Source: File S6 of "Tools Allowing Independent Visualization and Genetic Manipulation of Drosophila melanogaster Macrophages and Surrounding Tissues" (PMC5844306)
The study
The authors make transgenic fly lines for labelling or manipulating plasmatocytes (Drosophila macrophages) and, separately, the tissues around them. One line, srpHemo-QF2, uses the Q system: QF2 acts on QUAS reporters, while GAL4 acts on UAS reporters.

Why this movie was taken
It tests srpHemo-QF2 combined with a GAL4 driver in one living embryo. Genotype: srpHemo-QF2 QUAS-mCD8::GFP/+; repo-GAL4 UAS-moe::mCherry/+. Green is membrane-targeted GFP under srpHemo-QF2, intended for plasmatocytes; magenta is moesin-mCherry (binds actin) under repo-GAL4, a glial driver used here to mark the nervous system. White means both signals overlap in the projection. Single panel, one whole embryo, selected at stage 15, untreated, at room temperature. Spinning disk microscope, 20x air objective; each frame is a maximum projection of about 40 µm, with slices every 3 µm. One frame every 15 min; printed clock (h:min) runs from 00:00 to 09:45. Scale bar length is not stated for the movie. Orientation is not stated for the movie; the still in the paper is described as anterior left, ventral up.

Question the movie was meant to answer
Where does each of the two reporters appear in the embryo, and how do the two labelled patterns relate over time?

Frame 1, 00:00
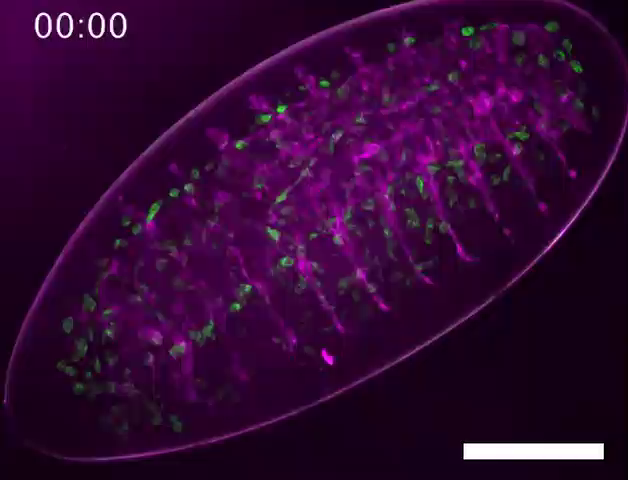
This embryo carries two independent expression systems: srpHemo-QF2 drives membrane GFP in plasmatocytes, and repo-GAL4 drives moesin-mCherry, which binds actin, in glia. The test is whether each stays in its own cell type as the two populations develop side by side.

From other work, plasmatocytes arise in the head mesoderm and have spread through the embryo by about stage 15, partly along the ventral nerve cord. They engulf dying cells and deposit matrix. Glia wrap neurons and also clear debris, while peripheral glia migrate out along the nerves.

Here, that dispersal is already well advanced: separate GFP-positive cells, some rounded and some elongated, lie at both ends of the embryo, along its flanks and between the nerves. The glia form a dense mCherry domain, probably the nerve cord seen obliquely, with segmentally repeated processes leaving it. These are most likely peripheral glia ensheathing nerves that run dorsally, if the orientation matches the paper's still; shorter projections on the opposite side may be their foreshortened counterparts.

Most GFP cells are distinct from the glial tracts, though many lie close to them. The few whitish spots could be cells stacked in the 40 µm projection, engulfed glial material or true co-expression; one frame cannot separate these.

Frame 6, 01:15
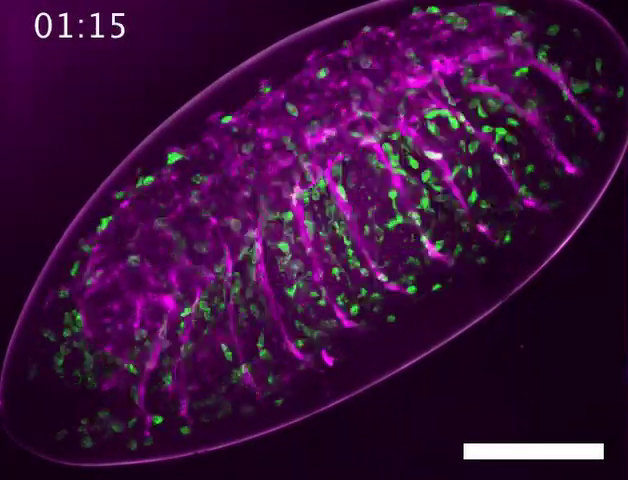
The body wall is sliding toward the head, more so the farther forward it lies. The ends of the segmental nerves shift headward by up to about 7% of embryo length in the front half, less in mid-trunk and hardly at all in the last segment, so the spacing between them widens. A roll about the long axis cannot do this; the epidermis carrying the nerve targets is probably being drawn forward, perhaps with head involution. A roll is superimposed: the glial domain shifts toward the presumed ventral edge and the far-side projections drop out of sight. The near-side nerves lengthen in projection by about a third while their outer ends do not follow the cord toward that edge, so glial extension along the nerves probably contributes, although the roll prevents measuring it.

Plasmatocytes become far more conspicuous between the nerves, most clearly from about 01:00, as rounded and strongly elongated cells. Their GFP signal about doubles, so reporter build-up or a shallower position explains much of the change; migration probably adds cells, but 15 min sampling is too coarse to follow most of them.

The two reporters still mark largely separate patterns, interleaved by segment. New whitish patches on several nerves fit plasmatocytes touching or overlying glia, although engulfed glial material or co-expression remains possible.

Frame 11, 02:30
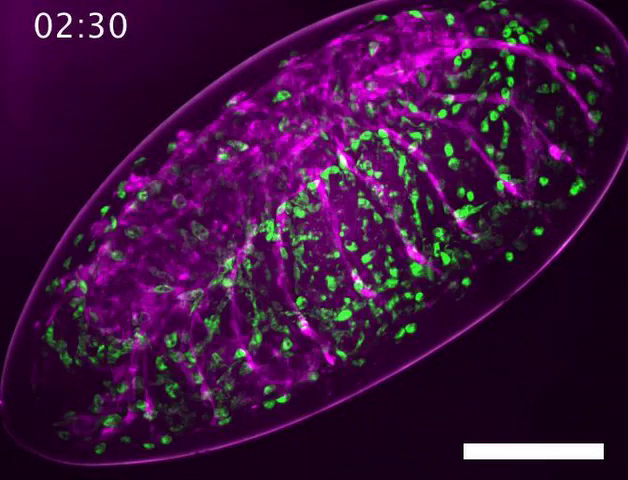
The nerve cord is condensing. Between 01:15 and 02:30 its posterior tip retreats toward the head by about 5% of embryo length, and one long nerve arcs from it to the tissue beyond. The outer ends of the last nerves barely move, so their roots are being drawn forward while they stay attached to their targets; a roll about the long axis cannot produce this. In other work, condensation starts at stage 15 with a rapid tail-to-head phase that needs collagen IV, deposited largely by plasmatocytes (PMC10390342); timing and direction here fit, but this movie does not test the cause. The front nerve ends go on sliding headward, so the body wall is still being drawn forward too.

Plasmatocytes remain abundant between the nerves and line the cord's edge, forming short arcs between neighbouring nerve roots from about 01:30. This fits migration along the cord's lateral border. Many show bright outlines with dim centres, as membrane GFP should give around a nucleus or a phagocytic vacuole.

Whitish patches change position along and between nerves from one time point to the next. That favours passing plasmatocytes overlying or touching glia, or carrying engulfed glial material, over stable co-expression in glia.

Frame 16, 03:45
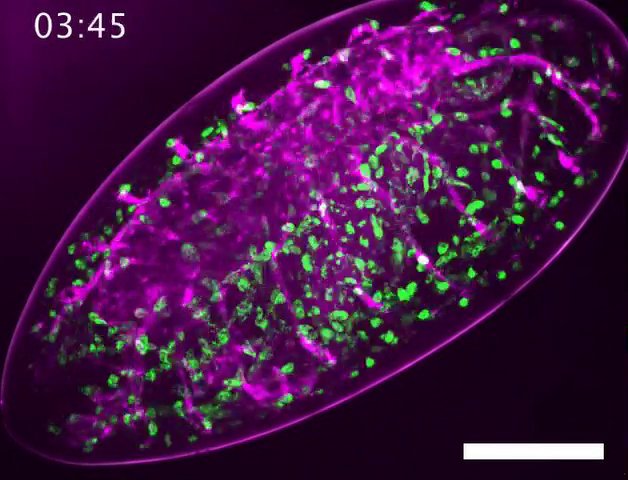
The nerve cord goes on shortening while the embryo rolls partly back. Its posterior tip retreats toward the head by about another 3% of embryo length between 02:30 and 03:45, while the outer ends of the last nerves stay put or drift slightly tailward and the long nerve stays attached; this supports condensation, since rolling about the long axis would not move the tip along it. The roll shows separately: from about 03:00, short glial projections with swollen ends stand out again along the presumed ventral edge, and near-side nerves shorten in projection, especially mid-trunk, so this is not nerve retraction. Early muscle twitches could drive the roll, but 15 min sampling cannot show them. The headward slide of the front nerve ends slows.

Plasmatocytes remain spread between the nerves, with much the same mix of rounded and elongated cells as before. From about 03:15 a faint GFP-lined oval appears beside the cord tip, and another outlines a rounded area in the flank; plasmatocytes are probably coating internal organs, perhaps gut.

Whitish spots recur at the swollen nerve ends but come and go between time points, again favouring plasmatocytes visiting or overlapping these glia over stable co-expression.

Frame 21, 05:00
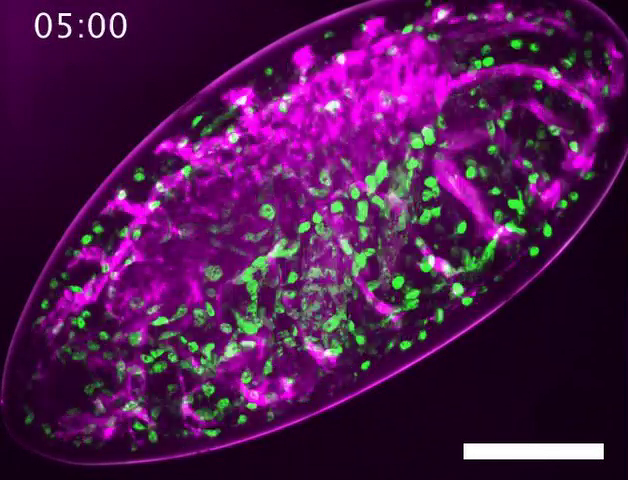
The nerve cord keeps condensing, and the embryo is probably starting to move its own muscles. From 03:45 to 05:00 the cord's posterior tip retreats by about 4% of embryo length, much of it after 04:30, while its glia look brighter and denser toward the posterior; reporter build-up probably adds to the brightness but cannot shift the tip. More nerves running beyond it come into view along the ventral edge. Around 04:15 many plasmatocytes look stretched or smeared together, as expected if the body moved during the z-stack, then appear as compact, separate cells again.

Near the posterior flank, a broad mCherry band lies over one of the thin nerves from about 04:30. It bends like a hook, with a second limb running tailward, and its nearer limb forms a thick bar by 05:00. That shape suggests a bend of gut, perhaps hindgut, coming into view, with ectopic reporter or autofluorescence, rather than sudden glial growth; a nerve in another plane is not excluded. The GFP-lined oval beside the cord tip fades by about 04:30, perhaps as gut moves or turns out of view.

Plasmatocytes remain dispersed, but some line up into a chain linking neighbouring nerve ends in the posterior flank, touching glia there. Overlap stays confined to small spots, and most cells between the nerves lack mCherry, so the two reporters remain largely separate.

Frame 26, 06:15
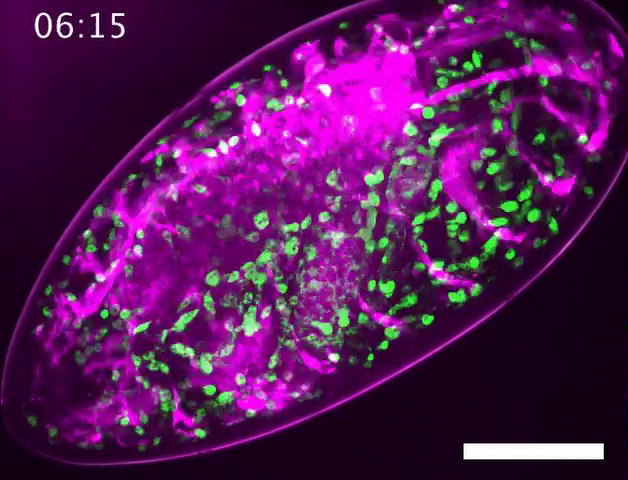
The nerve cord continues to condense at much the same pace. From 05:00 to 06:15 its posterior tip retreats toward the head by about 4% of embryo length, while the glia behind it merge into a denser, brighter mass. The long posterior nerve stays attached, and its stretch nearest the tip straightens. Rising reporter level probably adds to the brightness, but not to the retreat.

The broad mCherry band persists and bends between time points, so it is a real structure; it may be a gut tube such as the hindgut with ectopic reporter or autofluorescence, or a thick nerve lying in plane.

The plasmatocyte chain between nerve ends breaks into separate cells, so those contacts were temporary. The cells' enlarged look at 05:45 is gone by 06:00, fitting motion or defocus. Net-like ovals in the flank, weak in both channels, are probably gut, either coated by plasmatocytes or autofluorescent, so overlap there is poor evidence of co-expression. Most bright plasmatocytes still lack mCherry.

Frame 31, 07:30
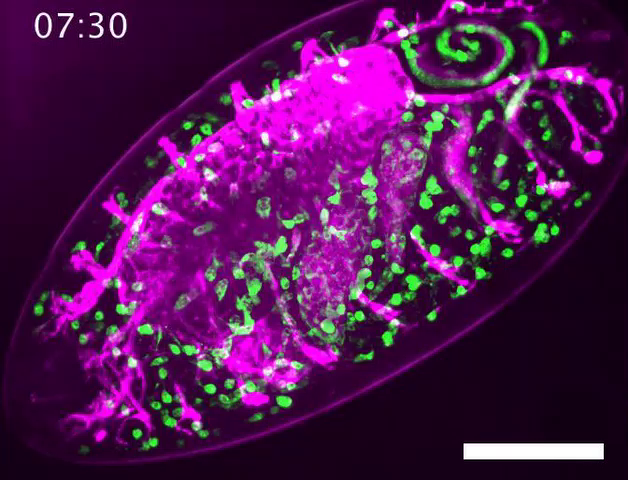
The embryo's inner organs are shifting and maturing, and GFP-channel signal now marks something besides plasmatocytes. Beside the cord tip, partial loops at 06:30-06:45 give way to a hook at 07:00, then a full spiral tube by 07:15-07:30; a second tube crosses the long posterior nerve. These are probably Malpighian tubules coming into view; in other work the posterior pair extends tailward across the hindgut (PMC2941037). The smooth, continuous tube signal does not look like a plasmatocyte coat, although separate round plasmatocytes lie inside the coil. At 06:45 and 07:15 the coil gives signal in both channels, far more mCherry-channel signal relative to GFP than plasmatocytes show, then mostly GFP at 07:30. Luminal autofluorescence fits the shared signal; srpHemo-QF2 activity in the tubules could add to the GFP.

The net-like oval near the cord tip lengthens into a tapered sac, supporting gut remodelling or turning. The broad mCherry band persists without resolving whether it is nerve or hindgut.

Condensation slows: the cord's tip recedes only 1-2% of embryo length, though its posterior end looks more compact and smooth. Plasmatocytes remain scattered between nerves, mostly without mCherry, and more of them are now round.

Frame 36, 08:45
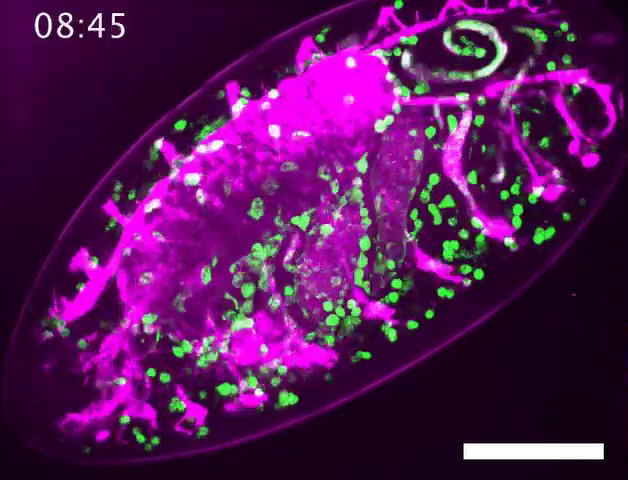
The nerve cord condenses only slowly now: its posterior tip draws back by about another 1-2% of embryo length, mostly between 07:45 and 08:30, while the long posterior nerve stays attached. Plasmatocytes, bright and whitish in projection, sit along the receding edge.

The coil near the tip is mostly GFP-channel signal until 08:30, then turns whitish at 08:45, repeating the shared signal seen at 06:45 and 07:15, while plasmatocytes in the flank keep the same balance of channels. A swing within 15 min is too quick for a change in gene expression; moving luminal contents, perhaps urate if these are Malpighian tubules, or a shift in depth fits better, although steady srpHemo-QF2 activity underneath is not excluded. The broad mCherry band gains a similar speckled whitish look along its upper stretch, so part of it is probably a tubule overlying a nerve or gut. The neighbouring sac widens as its network fades, fitting gut moving or remodelling.

Plasmatocytes look stretched at 07:45-08:00, probably because the embryo moved during the stacks, then appear as compact, round cells. Several line the border between the two gut-like regions. Most still lack mCherry, so the reporters stay separate outside these tubes and overlaps.

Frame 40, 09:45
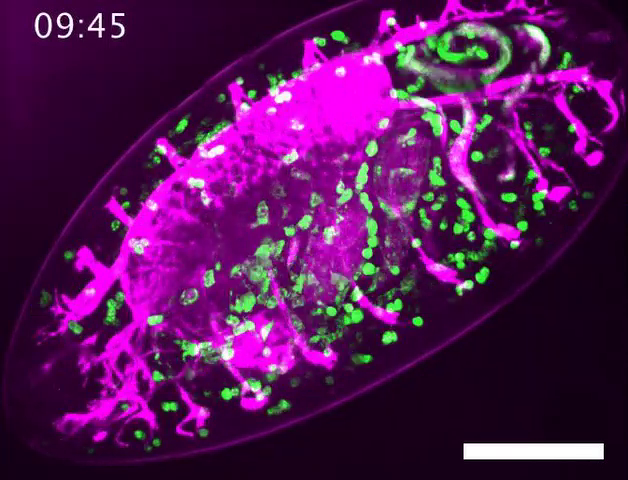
The gut is probably contracting or twisting within an embryo that now moves its own muscles. The long sac beside the cord tip blurs at 09:15, then by 09:30 becomes a rounded chamber narrowing to a waist and holds that shape to 09:45. A constriction forming, or a turn that exposes one, would both fit. Plasmatocytes line up more continuously along the border between the two gut regions, probably in the body-cavity space between them.

The cord tip moves by less than 1% of embryo length, so shortening has nearly stopped. A long nerve stands clear again of the mid-flank glial mass, perhaps a brain lobe, probably through movement rather than growth.

The coil's outer turn still gives signal in both channels, but its inner turn is mostly GFP again from 09:00, as before 08:45. Round plasmatocytes clustered inside the coil add to this, but the inner turn itself also gives signal, so srpHemo-QF2 activity in the tube remains possible, and autofluorescent contents may explain only the stretches that give signal in both channels.

Elsewhere, most plasmatocytes still lack mCherry and sit between glial nerves, supporting largely independent expression by the two systems.

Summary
Two binary systems run in parallel: srpHemo-QF2 drives membrane GFP in plasmatocytes, and repo-GAL4 drives moesin-mCherry in glia. At 00:00 plasmatocytes are already dispersed and segmental nerves leave a diffuse glial domain. By 02:30 both reporters are brighter, GFP per cell more than doubling, and plasmatocytes fill the spaces between nerves and line the cord's edge, although rolling exposes more of that flank. Meanwhile the front nerve ends slide headward by up to about 12% of embryo length while the last ones hold, so the body wall is drawn forward. The share of near-round plasmatocytes stays near 30% until 06:15, then is mostly 40-50% when the embryo is still. Contacts with nerves appear mostly brief, as in the chain present at 05:00 and broken by 06:15.

The nerve cord compacts. Its posterior tip retreats by roughly 18% of embryo length, about 15% of it between 01:15 and 06:15, then slows and nearly stops after 08:45, while its long posterior nerve stays attached. This is condensation, known from other work to start at stage 15 with a rapid tail-to-head phase that needs collagen IV largely from plasmatocytes (PMC10390342). From about 04:15 the embryo probably moves its own muscles. Coiled tubes appear from 06:30, and gut regions change shape to 09:45, with plasmatocytes lined up between them.

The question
The movie answers the question partly, and fairly well. GFP marks dispersed single cells with plasmatocyte form and distribution; mCherry marks the nerve cord, nerves and their swollen ends. The patterns interleave while most GFP cells lack mCherry, clearest at 02:30, 05:00 and between the posterior nerves at 07:30 and 09:45. Their relationship changes as the cord compacts and plasmatocytes move, but the reporters stay largely separate.

Whitish cells on the cord and nerve ends remain unresolved: a 40 µm projection cannot separate stacking, engulfed glia and co-expression. The tubes at 06:30-09:45 are an exception, carrying GFP-channel signal outside plasmatocytes. Without single-system controls, the movie cannot exclude low-level crosstalk.

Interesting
First, coiled tubes beside the cord tip, probably Malpighian tubules, swing between signal in both channels (06:45, 07:15, 08:45) and mostly GFP (07:30-08:30), while flank plasmatocytes keep a steady balance. Moving autofluorescent contents such as urate, or srpHemo-QF2 activity, could explain this, perhaps together. I am fairly confident of the signal, but not of its source. Imaging embryos without reporters, and QUAS-GFP alone with a tubule marker, would separate these.

Second, plasmatocytes become rounder after 06:15 and, by 09:45, line the border between two gut regions. They could be depositing matrix there, or be loosely held or carried by body-cavity fluid as the gut moves. Confidence is moderate for the pattern and low for the cause. Tracking at one-minute intervals with tagged collagen IV, with and without muscle paralysis, would test it.

Third, the cord tip retreats quickly until about 06:15 and slowly afterwards, while the body wall slides headward only early on. The slowing resembles the two phases described elsewhere (PMC10390342), but the fast phase looks longer here, perhaps because of room temperature. Confidence is fairly high for the slowing and low for its cause; measuring cord length in 3D in paralysed and plasmatocyte-ablated embryos would help.

